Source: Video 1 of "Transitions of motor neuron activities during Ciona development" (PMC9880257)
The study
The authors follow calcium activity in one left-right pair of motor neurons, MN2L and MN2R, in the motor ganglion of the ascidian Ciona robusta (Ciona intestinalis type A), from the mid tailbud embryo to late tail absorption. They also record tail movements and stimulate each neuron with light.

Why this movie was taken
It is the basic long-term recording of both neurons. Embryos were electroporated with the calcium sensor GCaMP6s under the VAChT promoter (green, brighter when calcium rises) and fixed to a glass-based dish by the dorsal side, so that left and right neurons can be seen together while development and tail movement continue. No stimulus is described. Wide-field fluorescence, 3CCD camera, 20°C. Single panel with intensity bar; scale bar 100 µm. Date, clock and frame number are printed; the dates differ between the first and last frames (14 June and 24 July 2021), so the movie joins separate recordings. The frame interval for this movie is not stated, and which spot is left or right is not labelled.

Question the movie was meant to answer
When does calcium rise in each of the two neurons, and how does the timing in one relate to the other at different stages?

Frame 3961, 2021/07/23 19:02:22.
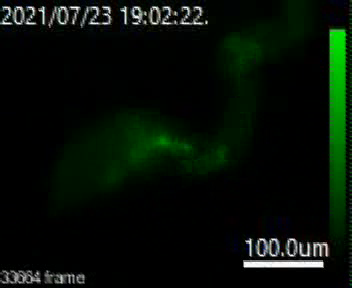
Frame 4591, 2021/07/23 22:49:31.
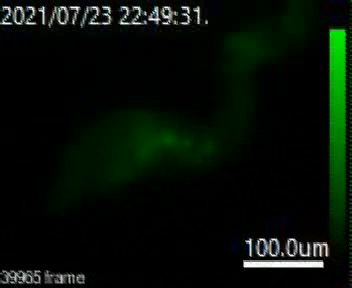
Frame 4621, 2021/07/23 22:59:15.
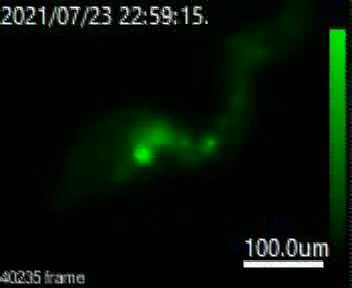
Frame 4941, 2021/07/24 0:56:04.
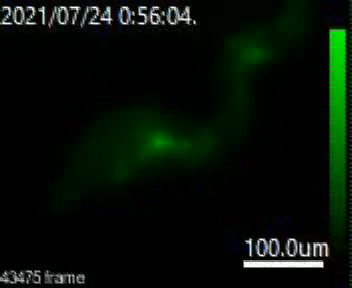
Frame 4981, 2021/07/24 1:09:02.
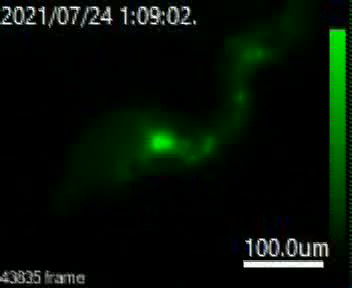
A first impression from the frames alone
Two neighbouring cholinergic cells repeatedly recover at very different speeds. Seen: after both 22:59 and 0:59 the trunkward cell nears baseline within about three minutes, while the ganglion soma stays high for ten minutes or more, still bright at 1:09. The same difference occurs in two events. Inference: one cell may produce a plateau, release calcium from stores or clear it slowly, while the other makes a short burst. If they are the left and right motor neurons, the pair has become physiologically asymmetric, but their identities are unknown.

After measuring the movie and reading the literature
Slow calcium waves appear late in tail absorption
In one sea squirt larva late in tail absorption, a spot in the motor ganglion that had made two brief calcium bursts four hours earlier makes two slow calcium waves, one of them alone, while a neighbouring spot makes only two brief bursts.

What cannot be tested comes first. The film is display-scaled, shows one image per 195 s in this session, and carries no cell marker. So identity, mechanism, and whether slow and fast signals share a cell stay open. Everything below is one animal; the other two movies cannot test it.

Late in tail absorption two spots about 25 µm apart behave differently. The first reader saw this correctly, but recovery was filmed for only one of the two events. At 22:59 both spots are bright. The trunkward spot loses 90% of its rise by the next image. The ganglion spot does not decay slowly: it rises for about ten more minutes, to 1.6 times its first rise, then falls over about fifteen. At 0:59 the ganglion spot is still coming down from another wave, and the film ends with it high. The trunkward spot is slower the second time, with 20% left after 195 s and 7% after ten minutes.

Two observations argue against a fixed difference in clearance. From about 0:27 the ganglion spot makes a smooth wave alone, while the trunkward spot moves about as much as blur predicts. And at 18:42 and 18:59 the ganglion spot recovered by 93-94% within one image, in 2 of 2 bursts. So the kept claim is narrow: two slow waves late, one isolated, against two brief bursts in the neighbour.

Several measurements cut against a tidy story. The tail-base region also falls more slowly late (65% and 100% left at the next image, against 9% at 18:42), so prolonged firing or slower clearance may contribute. The trunkward spot hardly joined the early bursts, so it is not shown that a symmetric pair became asymmetric. The ganglion centre shifts by several microns between early bursts and late waves, and NMF assigns the two waves mainly to different components, so overlapping cells are quite possible. A train of unresolved bursts is also possible. The display is near its ceiling.

The paper describes Phase VII as synchronous, sporadic bursts, 'long' meaning over 30 s, and plots narrow overlapping spikes. It shows multi-minute bursts in Phase VI, in both neurons. I saw no slow wave in one spot in Figs 1-4 or 7 or the text. The Phase VII plot may stop an hour before these waves, though several of its spikes have no counterpart in the film. Ganglion neurons are largely removed at metamorphosis; that this explains the waves is untested. The next step is the authors' raw frames, about 2 s apart, from 21:54 to 1:09, and the other animals.

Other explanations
Exclusive of the best explanation: 
(1) Train of short bursts unresolved at 195 s, seen as a wave, 20%. For: sparse sampling, and late tail-base slowing fits prolonged firing. Against: smooth course over 6-9 images. 
(2) Slow clearance, store release or sensor effect after a brief shared burst, 10%. For: late tail-base decay is slower than early. Against: two fast earlier recoveries of the ganglion spot, continued rise after 22:59, isolated 0:27 wave. Slower clearance acquired late may still contribute. 
(3) Artefact of lamp, focus, saturation or compression, 5%. Against: neighbour and haze do not follow; clipping cannot make an isolated wave.
Questions within the best explanation: 
(4) different overlapping ganglion cells make the early bursts and each wave: for, centroid shifts of a few px and NMF; against, the tissue itself moves over hours; about 60%. 
(5) cause is degeneration or light damage: larval ganglion neurons are largely removed at metamorphosis and imaging was long; no death marker, untested; no probability assigned.

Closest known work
Nearest, opened: PMC9880257 (source). Same: same recording, bursts in tail absorption, and multi-minute bursts in Phase VI. Different: those are shared by both neurons. What is left as new: two slow waves of about 25 min or more in the ganglion spot, one without the neighbour, in one animal.
PMC7596717 (passages opened): Ca2+ transients in gnrh2 motor ganglion and nerve cord cells of 19-20 hpf larvae; earlier stage; no such wave in the passages read.
PMC12176390 (passages opened): Ca2+ rise in adhesive papillae at the start of metamorphosis; other cells.
PMC11273300 (passages opened): most larval ganglion neurons are eliminated while neck-derived cholinergic neurons survive; no calcium imaging in the passages read.
PMC10923776 (passages opened): apoptosis wave from tail tip to trunk; no neuronal calcium in the passages read.
Not opened, listing only: PMC6399429 (developmental axon degeneration requires Ca2+ influx), PMC11452489 (plateau depolarisations in calcium imaging). Slow or plateau calcium activity is in general a known kind.

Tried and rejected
Exponential decay fit: not attempted, the fast fall is unresolved at 195 s and the slow signal rises first. Blur from ganglion to trunkward spot: regressed out; bursts remain 167 and 146 grey levels above it, 9 and 22 one image later. NMF to separate cells: not decisive, and it places the two waves mainly in different components, against a single source. 'Slow signal confined to the soma': dropped as a general claim, true for 1 of 2 waves. 'Pair becomes asymmetric': dropped, trunkward spot nearly silent early. Global light or focus change: rejected by haze and neighbour. Automatic scale-bar reading failed (zeros). Left/right identity cannot be assigned here.

